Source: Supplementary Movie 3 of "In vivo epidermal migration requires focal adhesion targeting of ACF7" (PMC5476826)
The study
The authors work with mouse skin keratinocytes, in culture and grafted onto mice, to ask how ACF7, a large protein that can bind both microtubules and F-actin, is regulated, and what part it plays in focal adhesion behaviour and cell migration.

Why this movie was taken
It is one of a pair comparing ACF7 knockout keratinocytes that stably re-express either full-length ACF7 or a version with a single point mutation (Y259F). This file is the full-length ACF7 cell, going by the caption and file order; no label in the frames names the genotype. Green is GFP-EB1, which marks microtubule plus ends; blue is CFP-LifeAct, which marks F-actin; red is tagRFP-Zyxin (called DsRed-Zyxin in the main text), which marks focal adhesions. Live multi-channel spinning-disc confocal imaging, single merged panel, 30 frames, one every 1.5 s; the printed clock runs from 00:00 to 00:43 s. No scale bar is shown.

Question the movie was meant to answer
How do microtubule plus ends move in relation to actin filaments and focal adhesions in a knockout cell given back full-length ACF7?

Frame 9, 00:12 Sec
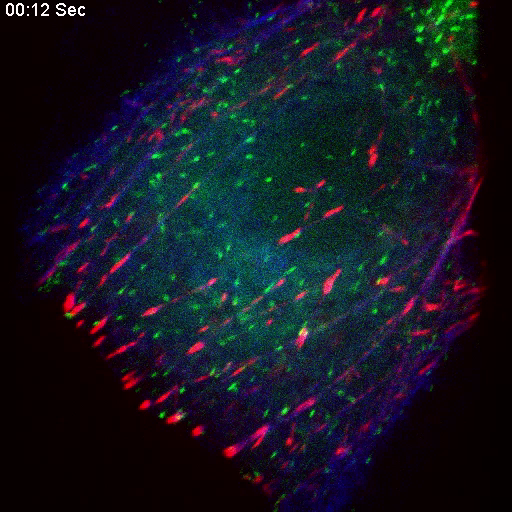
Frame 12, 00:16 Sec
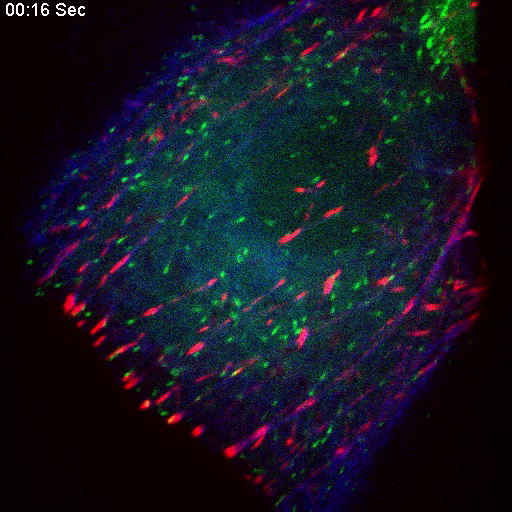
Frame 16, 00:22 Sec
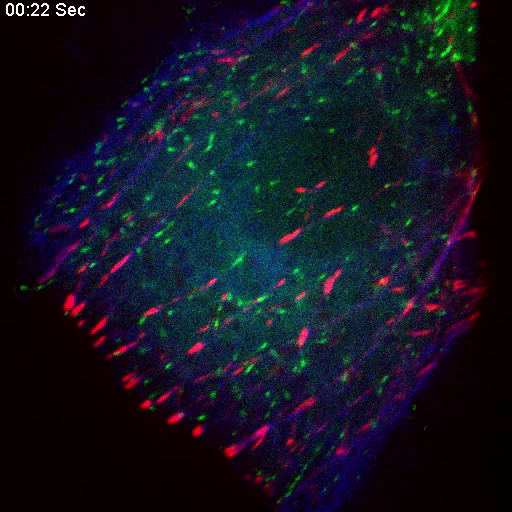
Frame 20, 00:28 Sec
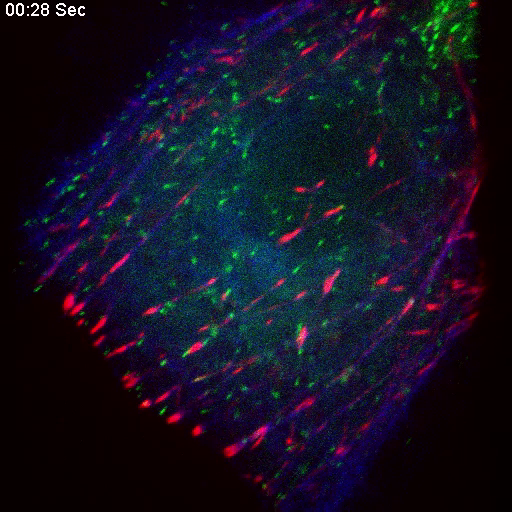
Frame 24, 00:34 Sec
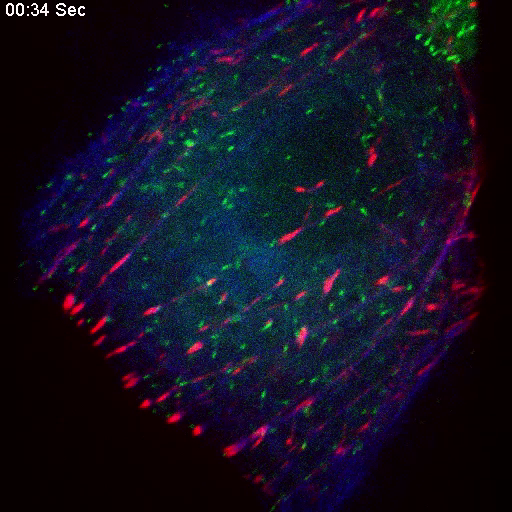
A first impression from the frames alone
Zyxin fills the gap between two short streaks, making one continuous line within about 15 s. The frames show two separate zyxin streaks becoming one nearly continuous line while the large plaques keep their place. My earlier measurement put the rise in the gap at about fourfold after bleaching correction, and a connected actin line slid sideways. Zyxin is known to gather on strained or damaged stress fibres within seconds. I infer a local rise in tension or a fibre repair event, unprovoked and away from any clearly visited plaque. It is the only marked scaffold change in an otherwise static network. A fibre settling into the focal plane could also produce it.

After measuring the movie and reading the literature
Two zyxin patches slide together and merge
In one skin cell, on one thin line in a moving flank, two patches of the adhesion protein zyxin slide towards each other, brighten and merge during a 43-second film, so the gap between them closes mostly by convergence and does not look like a tear being filled.

What cannot be tested comes first: this film has no z-stack and no myosin or alpha-actinin marker, and its actin signal on this line is near the detection limit. Cause is therefore inference, and the claim covers one event in one cell.

The structure is real. Two short zyxin streaks on the cell's right flank end as one line. The first reader saw a gap being filled in frames 13-24. Kymographs show the two streaks moving towards each other from the first frame and merging: 18 px apart in frame 1, 6 px in frame 28, one peak at the end. A separate tracker gives 17.7 to 7.2 px. Of 700 neighbouring pairs, 6 lost more than 40% of their spacing, and this pair lost the most. The rise in a fixed box is partly the left streak passing through, since the box dims again by frame 30.

Is sliding enough? Not alone. With fixed brightness it predicts about two-thirds of the final valley. When the two bands are also allowed to brighten, convergence reproduces the valley from frame 15 onward. Only frames 11-13 show extra signal in the gap. Zyxin on the whole line rises 1.5-fold raw and up to 2-fold after bleaching correction, which overshoots on plaques.

Repair of a tear fits poorly: published strain sites lengthen and thin, whereas this segment shortens and shows no actin loss beforehand, within the weak signal. Focus cannot be dismissed as a source of brightness. Actin and zyxin do rise together over the first 18 frames, which the first reader named as a sign of refocusing, and a small stage or focus jump occurs at frame 18. But actin then falls back while zyxin stays high, nearby lines dim and recover in a step that this line does not show, and focus does not readily slide one band 15 px towards its neighbour.

The flank is not static: 10 of the 12 fastest tracks lie on it, this streak among them, and the line moves sideways by 5 px. The simplest reading is that one fibre segment shortens, by contraction or slack take-up, as the flank rearranges. Two overlapping fibres, or an end letting go, remain possible.

The Y259F cell shows 0 of 1,574 such pairs, but it is one stiller cell. The source passages and figures examined do not treat this. Uneven fibre contraction and zyxin loading of strained fibres are known. What is left is a small new example; a film with myosin, alpha-actinin and depth would decide the cause.

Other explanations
1) Zyxin recruitment to a torn or strained segment (first reader), about 10%. For: zyxin rises 1.5-2x in tens of seconds; small gap excess at frames 11-13. Against: published strain sites lengthen 2-5 um with thinning actin; this segment shortens, and LifeAct shows no fall before the zyxin rise, though LifeAct is too weak to be decisive.
2) Fibre settling into focus, about 15% as main cause, and a likely contributor to brightness. For: the right-hand extension also appears after frame 12; local sharpness rises 1.29x against 1.07-1.17 elsewhere, a measure confounded by the streak itself; a stage or focus jump occurs at frames 17-18; LifeAct does rise with zyxin over the first 18 frames (4.8 to 8.9), the pattern the first reader named as favouring refocus. Against: refocus does not readily move one peak 15 px along the line while its partner moves 3; two nearby lines dim over frames 8-17 and recover in a step at 18, whereas this line rises smoothly; LifeAct falls back to its start while zyxin stays 2.4x up.
3) Two fibres or adhesions at different heights sliding past each other, or an end retracting after detachment, about 15%. Not excluded.
4) Bleaching, drift or repeated frames as the cause: excluded (raw signal rises against bleaching; drift below 1 px; every frame differs).

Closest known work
Nearest opened: PMC3749209 (passages read): spontaneous stress-fibre strain sites recruit zyxin and paxillin. Same: unprovoked zyxin gain on a fibre within a minute. Differs: those sites lengthen and thin; this segment shortens.
PMC5477492 (passages read): local RhoA drives actomyosin flow along fibres, zyxin goes to strained sites; it cites earlier reports that sarcomeres collapse to a minimal length after severing and that sarcomere size fluctuates over about 20 min. Same kind: movement along fibres, shortening when tension falls. Differs: unprovoked, about 40 s, keratinocyte.
PMC6281606 (passages read): calponin-3 loss gives uncoordinated tug-of-war contraction and breakage. Same kind of uneven contraction; no zyxin merging in the passages read.
PMC2749798 (endothelial sarcomere mechanics): tried, not in the open collection. PMC11118565 and PMC3711034: abstracts only.
LEFT AS NEW: one unprovoked merger of two zyxin bands, with brightening, in a keratinocyte.

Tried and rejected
Two-Gaussian fit: sound to about frame 18, unstable once the peaks merge; replaced by smoothed peaks and a blob tracker. Fixed-box gap intensity: misleading because a moving streak crosses it. My first superposition reading used valley/peak ratios only and understated the brightening; redone in absolute units. LifeAct thinning test: near the null except mid-film (a visible bundle scores 8-10), so no strong claim. Local sharpness: confounded. Trailing-segment lengthening: threshold-dependent, not claimed. A 4x rise at x 473,y 118 on the cell edge: not used, since the line moves into the box.

